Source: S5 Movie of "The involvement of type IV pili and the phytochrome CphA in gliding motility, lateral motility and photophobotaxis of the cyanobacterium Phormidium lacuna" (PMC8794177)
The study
The authors insert a kanamycin resistance cassette into type IV pilus genes and a phytochrome gene of the filamentous cyanobacterium Phormidium lacuna, then compare mutants with wild type on agar, in liquid and in response to light.

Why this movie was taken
It belongs to a set of films, one per strain, of filaments in liquid. The strain here is pilA1', in which the gene for the pilus protein precursor is interrupted in only some of the chromosome copies. (The caption and file order give pilA1'; the main text cites the S4 and S5 movies together for pilA1' and cphA, so a swap cannot be fully excluded.) Filaments were cut and separated with a rotating knife, then placed in antibiotic-free f/2 seawater medium in a Petri dish without agar. Single panel, ordinary light microscopy, 10x objective, no fluorescent marker. Recordings lasted 30 s, without time lapse. No scale bar or clock.

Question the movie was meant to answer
Do filaments of this strain move in liquid, and if so, how?

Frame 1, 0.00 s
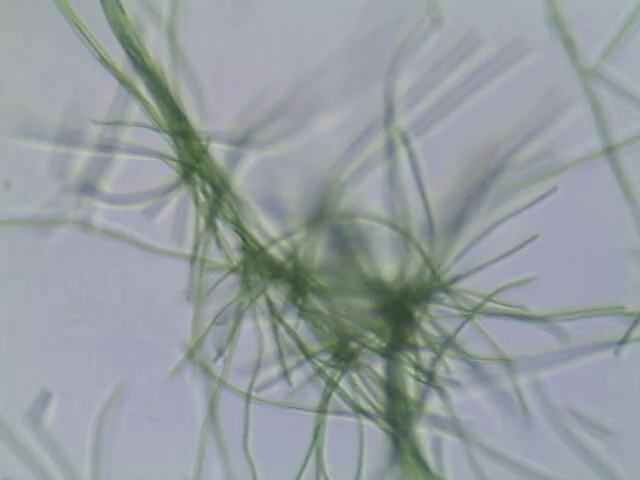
Phormidium lacuna grows as unbranched filaments, each a single row of photosynthetic cells joined end to end. In wild type, filaments glide along their long axis and can reverse. In related filamentous cyanobacteria, type IV pili drive or assist gliding: ATPases extend and retract fibres of pilin, made from the PilA1 precursor, which grip a surface, secreted slime or a neighbouring filament. Each cell carries many chromosome copies. Here only some pilA1 copies are interrupted, so the intact ones probably still supply pilin, perhaps less of it, and no antibiotic favours the mutant copies. The movie therefore asks whether a reduced pilA1 dose still permits movement in liquid, where there is no agar to pull against.

The filaments now form a connected, three-dimensional aggregate. Many run side by side in thick cables that meet in dense knots, where stacked photosynthetic pigment absorbs most light, while single filaments splay outward with free ends, some far out of focus. Only a few lie apart. Either the knife left these clumps intact or the filaments regathered afterwards, probably held by slime, pili or simple entanglement. Gentle bends show that the filaments are flexible, but one still frame cannot show whether any is gliding.

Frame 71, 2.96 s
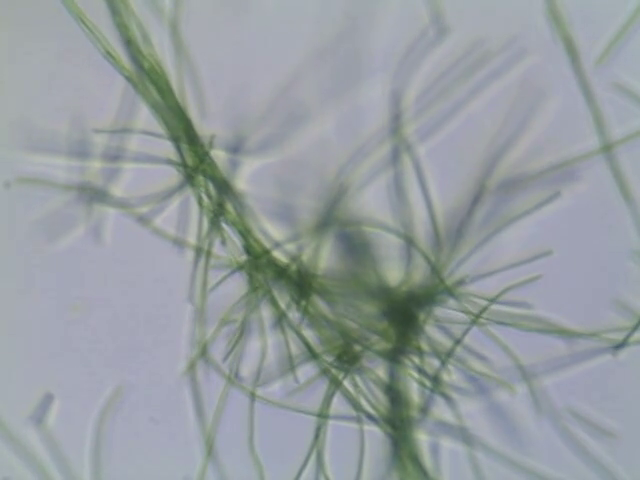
The filaments are moving even without agar, so the strain is probably still motile if this movement is active. A long filament anchored in the upper cable sweeps sideways over several of its own widths within three seconds, bringing its free end into view. On the far side of the dense knot, one free arm swings toward its neighbour, while arms on either side of it barely turn. Among the few separate filaments, one end that touched a long neighbour withdraws along its own axis by about five filament widths, suggesting gliding.

The knots and cable shift together by about one filament width, while isolated filaments below the cable and a short rod near them stay put. Turning or drift of the clump therefore contributes, but cannot explain such unequal arms; local currents could still help push the flexible ones. Probably, filaments use pili to pull on one another or on shared slime inside the bundles, and small pulls at an anchored base become large swings at the free end. The aggregate would then supply the traction agar normally provides, though pili themselves are not visible.

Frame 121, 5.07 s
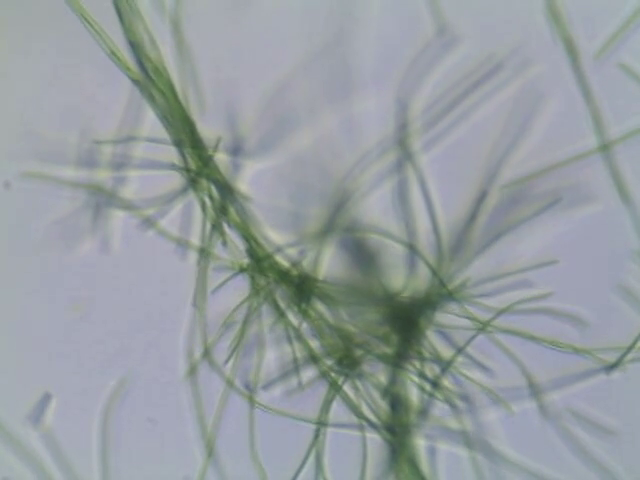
The aggregate keeps moving its free arms, and neighbours now pass one another in opposite directions. Beside the far knot, three sharply focused arms swing steadily one way, while a short arm and a curved one, both lying deeper or shallower, swing the other way. The short arm crosses a neighbour about midway through, and the curved one peels away from the cable it overlapped. On the opposite side, a long filament's tip draws back toward the cable, but the cable and both knots shift the same way by about one filament width, so part of that retreat is the clump carrying it. The separate filament that had withdrawn along its axis now mostly swings sideways, away from its former contact.

Opposite motion at different depths suggests turning about an outward axis. The whole tuft may be rolling as it shifts, or bent filaments may be rotating individually. Many related cyanobacteria rotate about their long axis as they glide (PMC12956854), so a curved end would sweep an arc. Pili pulling within the knot could power either, but the movie cannot show whether they do.

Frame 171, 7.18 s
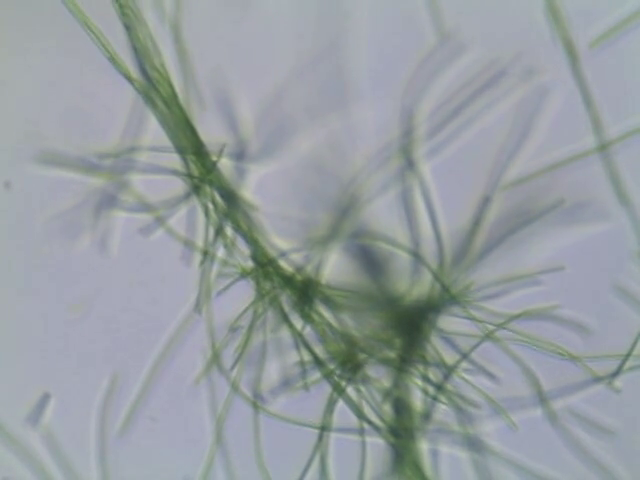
The aggregate keeps moving mainly by swinging filaments that stay anchored in it. The largest stroke comes from a filament hanging below the upper cable: after about half a second at rest, its free end separates from its neighbours and sweeps outward through many filament widths, most of it in under a second, then slows almost to rest by the end. Beside it, a curved filament shifts only slightly the same way and a short rod nearby does not move, so a strong local current is unlikely, although the sweeping filament may drag some liquid with it.

Higher on the cable, the long filament's tip swings one way and blurs while a thin neighbour swings the other way, so its apparent withdrawal is probably tilting through depth rather than gliding. Arms beyond the dense knot drift together, partly because both knots and the cable move with them by about one more filament width, making three to four since the start. The separate filament that had withdrawn swings sideways out of view.

Such unequal strokes fit individual filaments being pulled or twisted at their bases, added to a slow shift or roll of the whole clump. Pili probably contribute, but release of stored bending could also explain a fast stroke that decays.

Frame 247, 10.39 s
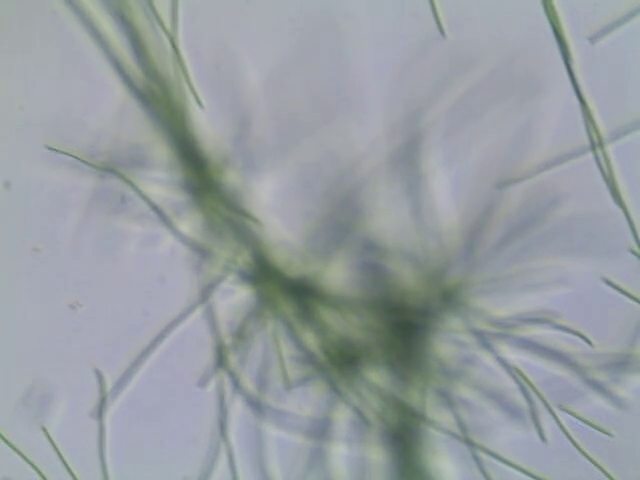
The aggregate shows only modest movement in this interval; much of the apparent change is refocusing to another depth. The knots and cable blur while separate filaments sharpen, so the clump stands well away from the layer holding those filaments, probably the dish floor. That layer shows an intimate contact: what I treated as one long filament beside the clump is two, crossing and partly wound around each other. Axial rotation during gliding could wind them, but so could entanglement, and I did not see it happen.

The hanging filament creeps a little farther outward after its fast stroke, then nearly stops where its tip overlaps the curved filament, whose own end shifts slightly. Contact there is possible, but could be mere overlap in depth. Far-side arms drift a short way the same direction, while most separate filaments hold their position. Movement therefore remains mostly with filaments anchored in the aggregate, and comes in bursts. Pili pulling in the bundle or relaxing bends remain equally plausible.

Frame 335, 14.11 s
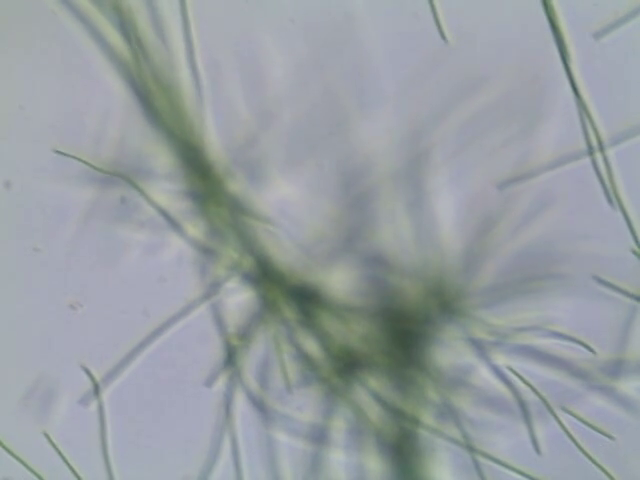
A separate filament now seems to glide, so movement is no longer confined to those anchored in the aggregate. Beside the far knot, it exposes about two filament widths more of its length along its own axis, tip leading toward the clump. Two others at the top shift by less than a width, too little to call. Debris that sharpens with these filaments stays in place, so the dish is not drifting, although debris stuck to it cannot report liquid flow. With pilA1 only partly interrupted, remaining pilin could still drive such gliding against the dish floor, though whether this filament touches it is uncertain. Meanwhile the cable and knots shift together by one to two widths.

The crossed pair partly separates early on: the shorter filament's tip peels off its neighbour, leaving them crossed higher up. I overstated their winding; this end was only loosely held.

Below the cable, the curved filament's end swings outward, slowing, while its lower part shifts the other way. It therefore pivots near its overlap with the hanging filament, whose tip also creeps outward. The hanging tip is blurred where the curved filament is sharp, so they probably lie at different depths and direct contact is unlikely; both may be relaxing bends. Far-side arms bend only modestly.

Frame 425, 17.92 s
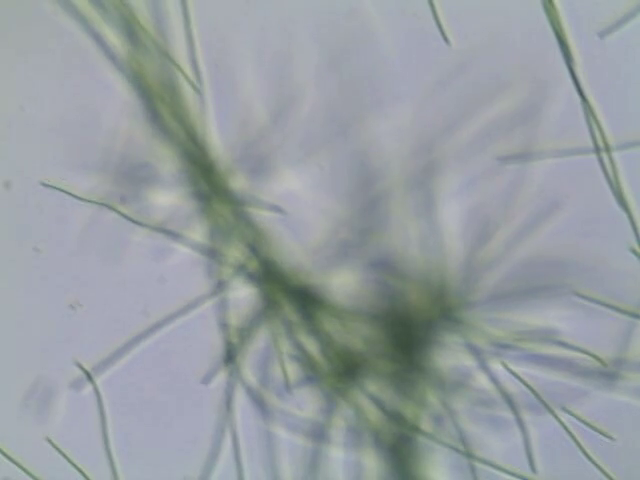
The aggregate and its separate filaments both keep moving, again with bursts among slower motions. High on the cable, the long anchored filament swings its tip toward the hanging filament, fastest near the middle of the interval, then almost stops. On the opposite side, a filament out of focus, crossing the pair in projection, swings its free end the other way and also stops. These opposite strokes argue against uniform flow; pulling at an anchored base, a rotating bent filament or relaxing bends all fit, and separate local currents are not excluded.

Gliding gains some support: the separate filament beside the far knot keeps advancing tip first toward the clump, by about two more filament widths. It also shifts sideways early, by at least as much, but slower axial travel continues after that eases. Reduced pilA1 dose could still supply enough pilin for this, though no pili are visible.

The crossed pair's shorter filament swings back against its neighbour, so the peeling I described was temporary. Reversible contact fits flexible filaments or weak adhesion. The curved filament continues to pivot slowly.

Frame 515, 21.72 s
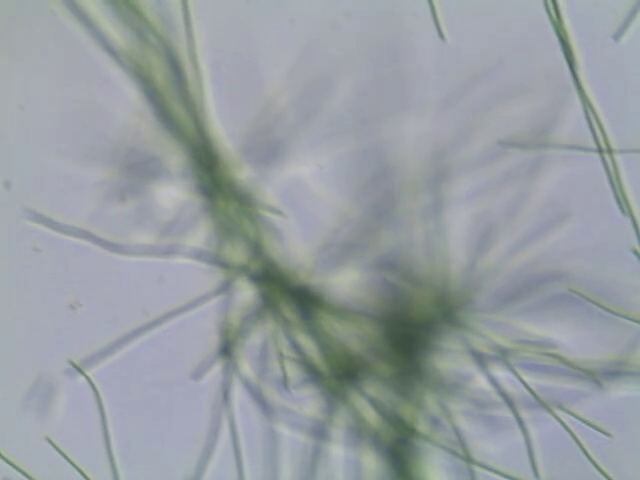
The long filament anchored in the cable pauses for roughly two seconds, then makes another burst of movement. Its middle bends toward the hanging filament before its tip snaps the same way and outward, covering about four filament widths in half a second near 20 s, then slows. This base-to-tip order fits force entering at the anchored end, perhaps from pilus-based pulling or axial rotation within the cable, although release of stored bending could give the same sequence. From the snap onward its free length blurs steadily while the separate filaments stay sharp, so it moves through depth, out of their layer; perhaps the tip had been held near the dish floor and let go. Its apparent outward reach is therefore not firm evidence of gliding.

The hanging filament's tip shifts slightly the opposite way, so one uniform current cannot explain both. Across the field, the filament crossing the pair sharpens and tilts, pivoting near the crossing. The pair's shorter filament peels its tip away again near the end, supporting weak, reversible contact. The separate filament beside the far knot advances only slightly, so its gliding has probably slowed.

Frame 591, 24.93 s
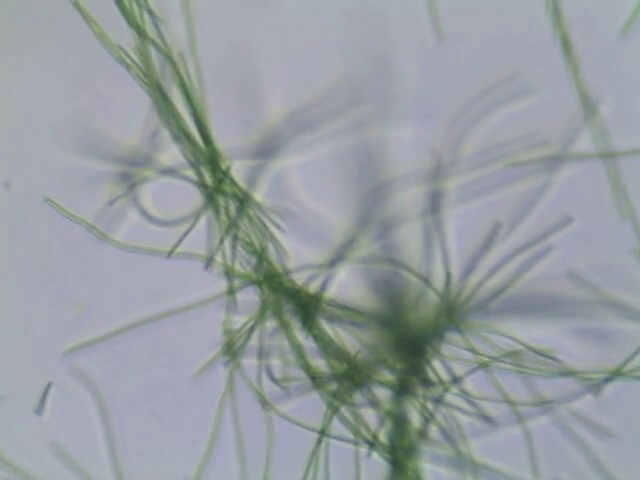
The aggregate goes through a quieter phase, with slow swings replacing the last burst; later in the interval much of the apparent change is refocusing away from the separate filaments and into the clump. Before that refocus, the long anchored filament keeps blurring while the separate filaments stay sharp, so it continues to move away from their layer. It then sharpens together with the cable, which places its free length near the clump's depth. Its tip also creeps back opposite to its snap, inward and away from the hanging filament. Elastic recoil, a weaker pull at its base or an unattached end swinging free would all fit. The hanging filament's tip swings toward it and clear of the curved filament it overlapped.

The filament crossing the pair swings its free end steadily toward the knot, pivoting near the crossing. The separate filament beside the far knot mostly swings sideways, with little sign of continued gliding. A short rod, perhaps a fragment, hardly moves, arguing against strong flow near it.

Refocusing also reveals individual filaments fanning from the cables, one curled into a loop that was probably already there. Such flexible, closely packed filaments could push or pull on one another, with or without pili.

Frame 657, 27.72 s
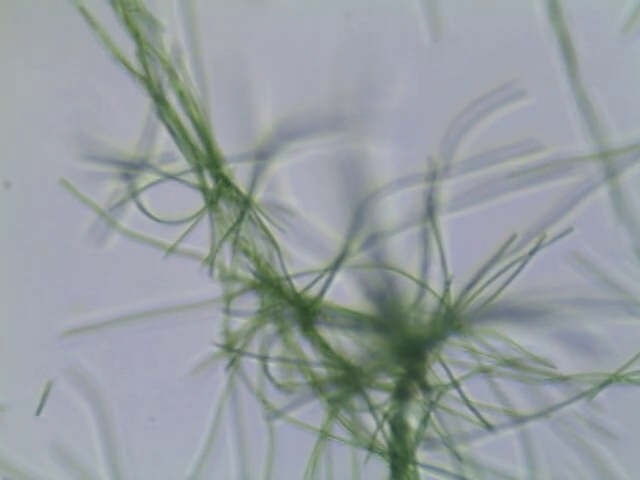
Filaments anchored in the far knot move independently, though mostly more slowly than in the earlier bursts. Of three neighbouring arms that sharpen together and so probably lie at similar depths, the two outer ones swing toward each other while the middle one shifts only a little. One outer arm crosses the middle arm within about a second, then creeps on past it; the other approaches steadily, a little faster near the end. A deeper or shallower arm sweeps much farther, toward the separate pair. The knot and cable also shift by about one filament width, so the clump's slow creep or roll continues, but rigid turning cannot make arms at one depth converge. That favours added forces acting on individual filaments: pilus pulling, axial rotation of bent filaments, or elastic relaxation.

On the other side, the long anchored filament continues its slow return, and the hanging filament still swings the same way. A local current could contribute to that shared drift, but the rod fragment, in focus at about the clump's depth, stays put. I see no clear new gliding.

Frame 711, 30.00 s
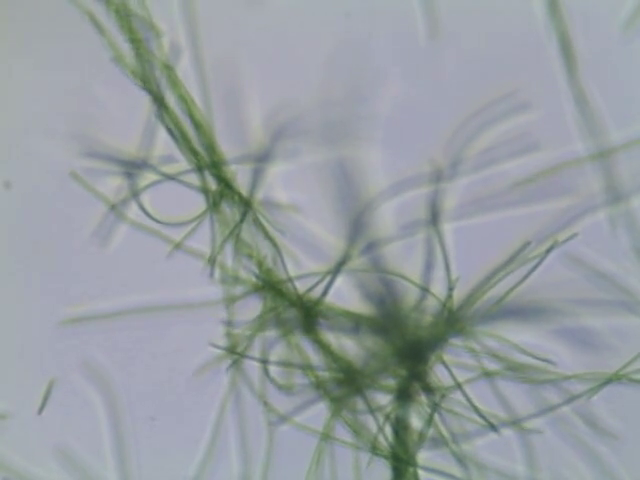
The aggregate ends the recording still active, but with slow, steady swings rather than bursts. The three neighbouring far-knot arms now shift the same way: the one nearest the upright arms sweeps steadily, while the arm that had crossed the middle one first hardly moves, then reverses slightly. A defocused arm behind them bends much farther in that direction. The knot and cable shift by less than a filament width, so slight turning of the tuft may still add to movements of individual filaments.

Across the clump, the long anchored filament continues its return and the hanging filament follows it. A defocused curved filament below shifts sideways while the nearby rod barely moves, again arguing against strong bulk flow. I see no clear new gliding.

Overall, these filaments move in liquid mostly by bending and swinging from contacts, while the whole clump creeps by several filament widths, with only limited signs of gliding. That fits remaining pilin sustaining motility, but without wild type or a pilus-free strain here, elasticity, other motors and local currents cannot be excluded.

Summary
Phormidium filaments are flexible rows of cells. They press against each other, slime or a surface to move, in some related species with help from type IV pili. Here they form a cohesive aggregate whose knots and cables hold many filament bases (0 s), leaving free arms that swing in liquid. A separate filament withdrew along its axis in the first 3 s, then swung out of view. Neighbouring arms moved in opposite directions by 5.07 s. The hanging filament made a large, decaying stroke at about 5.6 to 6.4 s, then crept on outward. Another separate filament advanced tip first between about 10 and 18 s, then slowed. The long cable filament snapped base first near 20 s, left the layer of the separate filaments and drifted back. The last seconds showed slow swings. Meanwhile the knots and cable crept together, three to four filament widths in the first 7 s and roughly seven to nine by the end, while the separate filaments' layer stayed in place. Pilus traction, axial rotation, elastic relaxation and currents around a loose clump could all contribute; the movie cannot separate them.

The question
The movie answers partly. Filaments labelled pilA1' do move in liquid: anchored filaments mainly bend and swing, in bursts or slow sweeps, throughout. Gliding is limited and less certain, best supported at 0 to 3 s and about 10 to 18 s. Opposed swings and a still rod near the clump's depth argue against uniform flow, though not against local currents. Remaining intact pilA1 copies could supply enough pilin, but the movie does not show that pili drive the motion or whether it is weaker than normal. Companion films help only roughly, since crowding and attachment differ: filaments labelled pilQ hardly move, while wild type and cphA swing clearly. The pilB clump also sways and drifts, at about two thirds of the apparent speed here, so swaying alone does not prove working pili. A swap with the cphA film cannot be fully excluded.

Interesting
1. The hanging filament swept the same way through most of the recording, ending far from its starting angle. A sustained pull or torque at its base could explain this, as could slow unbending or drift with the clump. The sweep is clear, its cause uncertain. Test: compare live, uncoupler-treated and fixed aggregates, with beads to map flow.

2. One filament paused, bent in its middle, then snapped at its tip (about 20 s) and rose or sank out of the separate filaments' layer. Force may enter at the anchored end and build until a contact, perhaps with the dish floor, slips. Confidence is good for the sequence and depth change, low for the cause, from one event. Test: fast three-dimensional imaging with labelled pili, and mutants lacking the extension or retraction ATPases.

3. The crossed pair's shorter filament peeled away, returned and peeled again (10 to 22 s). This suggests weak, reversible contact, perhaps through slime or pili, although depth overlap could mimic it. Confidence is moderate for the separation, low for adhesion. Test: stain slime and measure detachment force in wild type, pilA1' and a fully segregated pilus mutant.

